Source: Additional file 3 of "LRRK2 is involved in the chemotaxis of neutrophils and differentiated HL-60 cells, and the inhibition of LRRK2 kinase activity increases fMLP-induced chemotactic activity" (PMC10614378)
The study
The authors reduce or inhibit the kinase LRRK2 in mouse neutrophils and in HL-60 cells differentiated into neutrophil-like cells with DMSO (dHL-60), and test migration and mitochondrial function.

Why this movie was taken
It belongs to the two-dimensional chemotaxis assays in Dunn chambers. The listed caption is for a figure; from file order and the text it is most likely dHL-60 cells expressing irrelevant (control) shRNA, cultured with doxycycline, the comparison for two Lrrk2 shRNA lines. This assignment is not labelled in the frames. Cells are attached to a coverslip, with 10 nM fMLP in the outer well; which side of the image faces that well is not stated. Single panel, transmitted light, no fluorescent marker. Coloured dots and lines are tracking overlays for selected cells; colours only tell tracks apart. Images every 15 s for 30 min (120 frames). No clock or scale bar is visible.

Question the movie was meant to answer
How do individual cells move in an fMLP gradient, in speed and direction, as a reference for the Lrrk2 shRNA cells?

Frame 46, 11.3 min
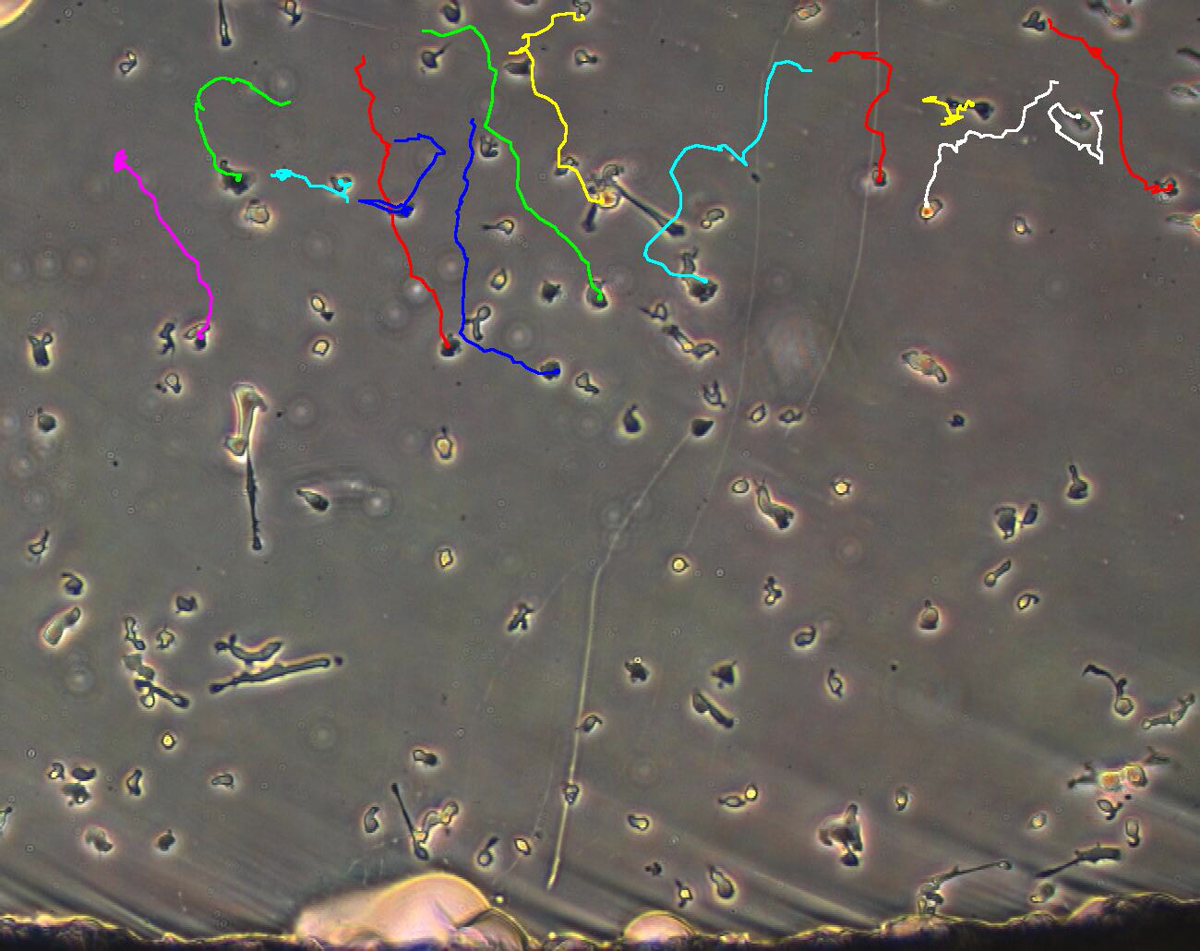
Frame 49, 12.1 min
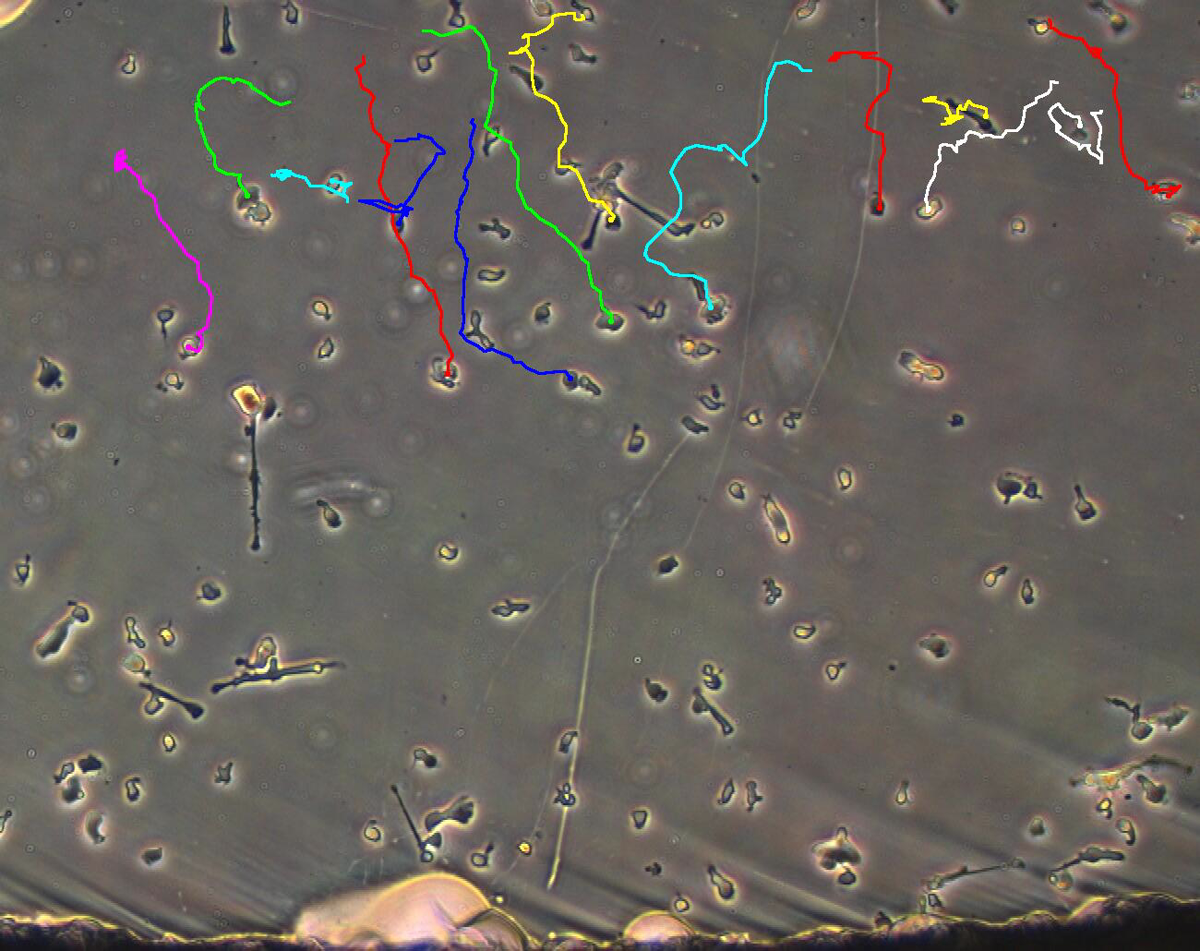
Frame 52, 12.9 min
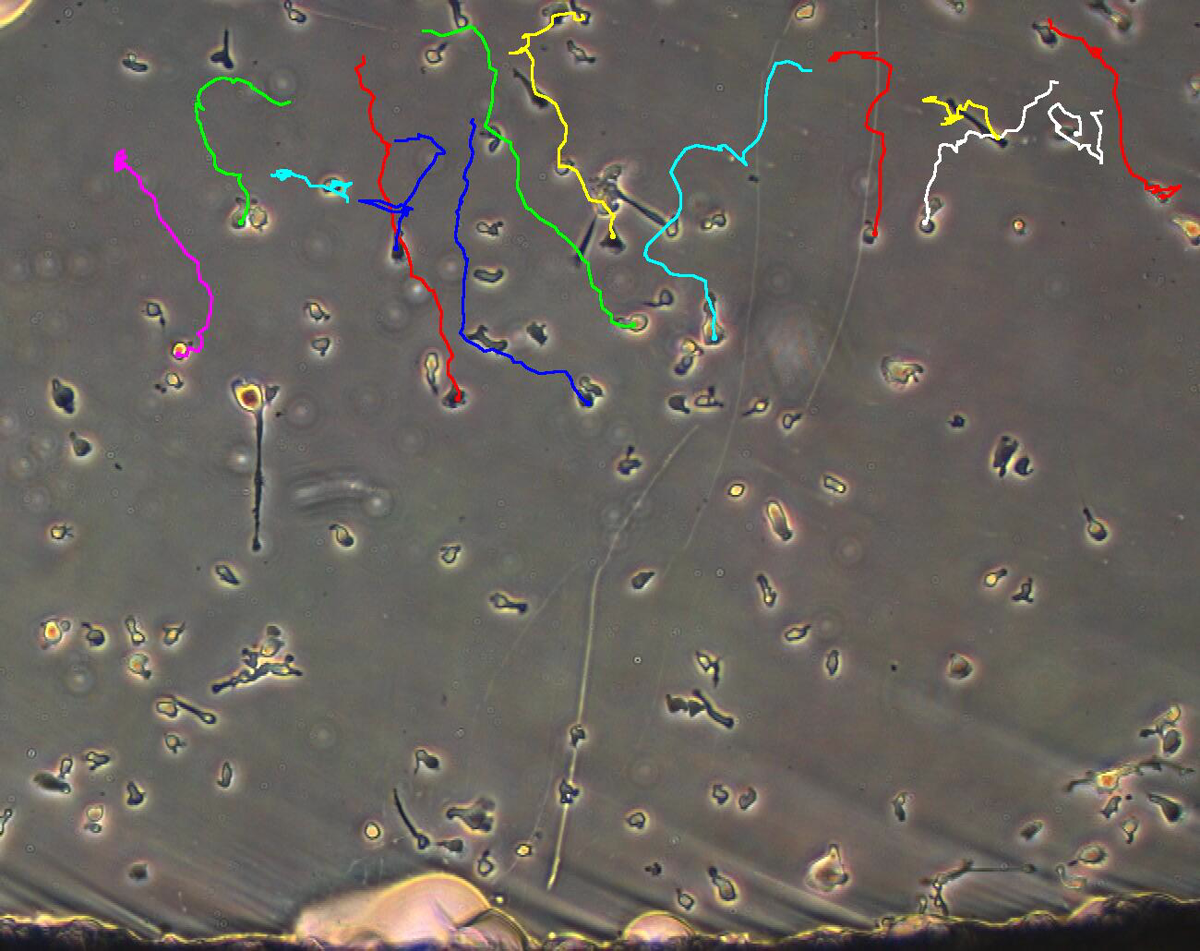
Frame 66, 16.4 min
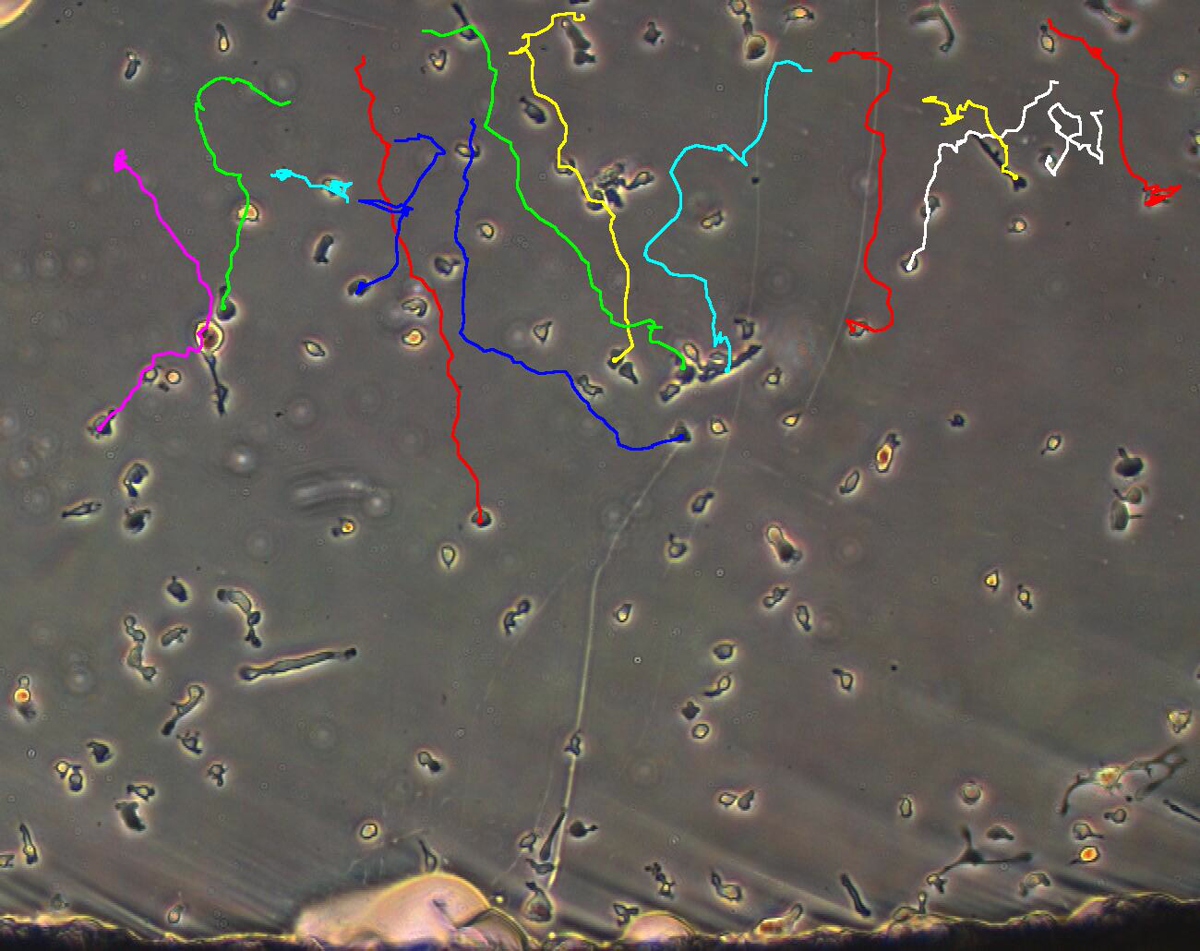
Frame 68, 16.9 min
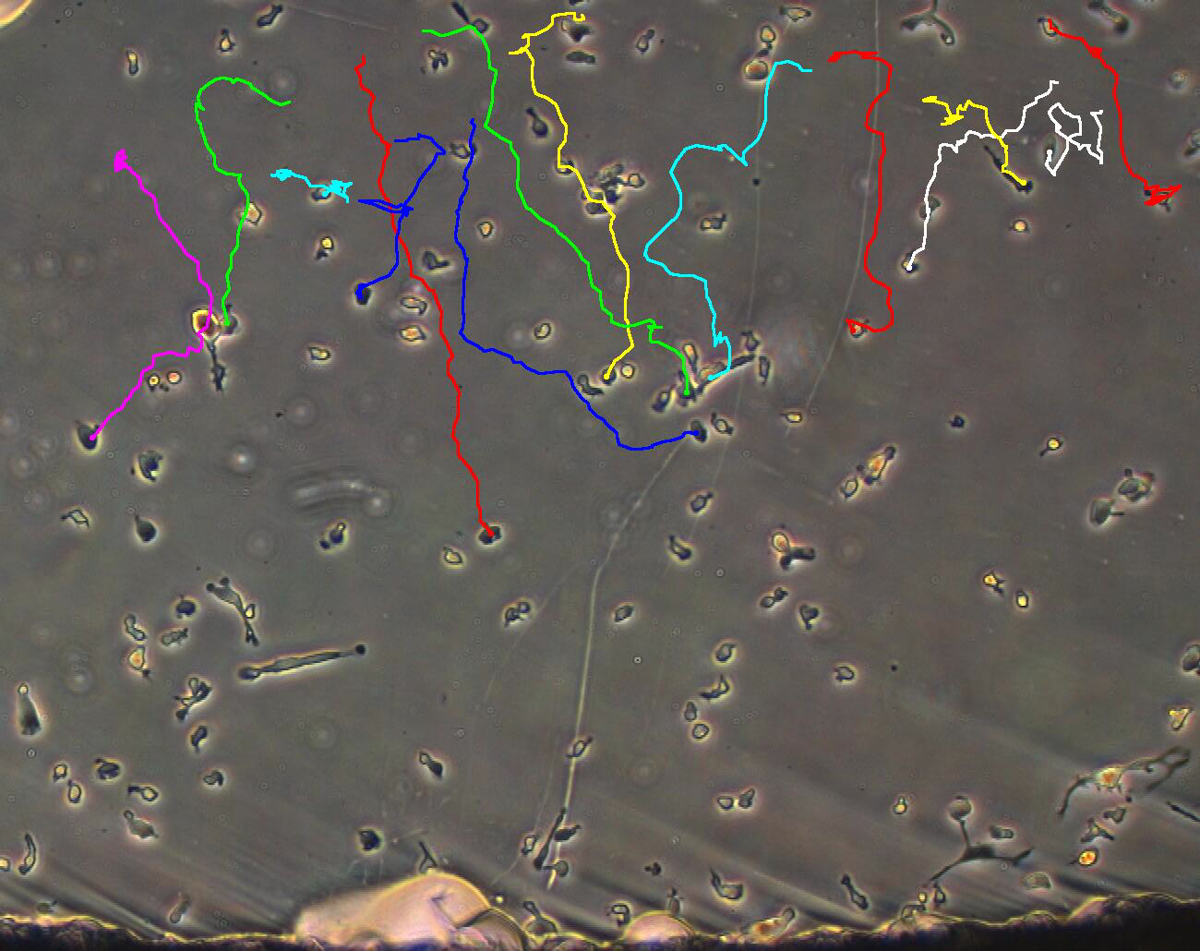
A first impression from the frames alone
Sawtooth extension and collapse of a tethered cell, with collapses roughly 7 min apart. Seen: a bar at this site shortens sharply near 12.1-12.9 min, regrows to 18.7 min, collapses by 19.4 min, regrows to 26.0 min, then collapses again over 26.2-28.5 min and starts regrowing. From about 16 min the knobbed end stays essentially in place. Slow growth and fast collapse look like a relaxation cycle: protrusion loads tension until the tip fails while the tether survives. The near-regular spacing is unexplained by the background. Caveats: only three collapses, and the first involves an overlapping cluster whose identity with the later bar is uncertain. Myosin II and integrin roles are inferred.

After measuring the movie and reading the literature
One stuck cell stretches and shortens four times
One neutrophil-like cell, held at one end, stretched and then quickly shortened four times in half an hour, at intervals that were not regular; why it shortens was not tested.

The cause of these collapses was not tested and cannot be in this movie: nothing reports tension, adhesion or myosin. What is seen is one cell and four events.

That cell does not crawl away like its neighbours. It grows into a bar, shortens fast and grows again. I followed it by eye from the first frame, where it is a large spread cell with several arms, to the last. The cell overlapping it near 12 min is a neighbour that separates upwards, so the first reader's doubt about identity is largely settled.

A straightened kymograph with hand-placed tips, backed by an automatic trace up to frame 105, gives straight-line lengths of 113 to 87, 131 to 84, 144 to 85 and 184 to 90 pixels. Collapses begin near 7.6, 12.1, 18.6 and 26.2 min. The first reader missed the earliest, and with it the waits are 4.5, 6.6 and 7.6 min: no seven-minute rhythm. The troughs are similar and the peaks rise, but four events cannot establish a rule, and counting an earlier arm retraction at frames 12-14 spoils the rising order of waits. Growth is not uniform either: it starts near 5.5 pixels per frame, later runs at 3.3-4.0, and stalls twice. The last drop is partly kinking. The left end is clearly held in three of four collapses, is hidden by a small cell in the first, and is re-sited by about 30 pixels at frames 58-66. The chamber itself does not move.

Adhesive stick-slip fits best. Yet the far tip is thin and pointed in only two of four collapses, and a neighbour touches the bar at three of four. The frame-75 collapse has no visible contact and a long contact at frames 83-98 brings none, so contact looks neither necessary nor sufficient, but its chance rate was not computed.

Elongated cells that extend and shorten appear in all four other movies inspected by eye, across knockdown, vehicle and MLi-2. One, in file 4, shortens twice, but it moves. None repeats the four-event train, so I claim it for this cell only.

The source paper plots speed and directionality. The nearest opened paper has HL-60 cells stretching between two fronts until one retracts; another has neutrophils elongating from a stuck tail. What remains new is the repetition in one cell. The search for stick-slip cell models failed, so earlier reports are likely. An ordinary mechanism, seen unusually well: a new case of a known kind.

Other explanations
(1) Contact with passing cells triggers collapse (about 20%). For: contact at 3 of 4 collapses: small cell at the base f31-34, overlapping cell f42-52, cell crawling onto the bar f104-109. Against: no cell seen touching at the f75 collapse; contact f83-98 without collapse, only a pause f89-92. Contact is frequent; whether 3 of 4 exceeds chance was not computed.
(2) A signalling programme in which stretch weakens the front, which then retracts (about 15%). Cannot be separated from adhesion loss here.
(3) Two joined cells, or a fused or multinucleate cell (about 5% as the cause of the pattern). For: unusually large, multi-armed at f5-18. Against two separate cells: continuous outline. No nuclear stain.
(4) Drift, focus, repeated frames: rejected.

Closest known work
Nearest: PMC10150694 (opened by passages). HL-60 neutrophil-like cells at a channel fork stretch between competing fronts; stretch correlates with falling Cdc42 at the fronts; one front then commits to a large retraction. Same: cell type, stretch then retraction. Differs: channels, two fronts, a single decision. Left as new: only the repetition, four times, in one cell held at one end on a flat surface.
PMC3808352 (opened by passages): FLNa-null neutrophils elongate because the tail fails to retract; MLCK-inhibited neutrophils have a tail tightly anchored that elongates. Same: held end, long body. Differs: defect at the rear, no repeated collapse in the passages.
PMC7265309 (opened by passages): adhesion-dependent over-long dendritic cells; directional oscillations under nocodazole. Differs: cell type, perturbation.
PMC4900667 (abstract only): membrane tension feedback limits actin assembly in neutrophils.
Stick-slip length oscillations of cells on lines are recalled, not found: search 31 returned only physics papers. Prior art there is likely and unverified.

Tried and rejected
Threshold segmentation of the bar merged with or jumped to neighbours; dropped. A check produced no output. Automatic tip trace fails at f57, 60, 76, 87 and after f105; hand tips used. The f115-120 slope printed by a check rests on failed tracing and is not used. Regular 7 min period and fixed length threshold: not supported. Drift or repeats: rejected. The elongated-object detector also picks chamber edge and tracking lines, so it served only to find candidates. Not run: chance rate of neighbour contact; independent automatic trace of the left end (hand points and kymograph only); length trace of the file 4 cell.

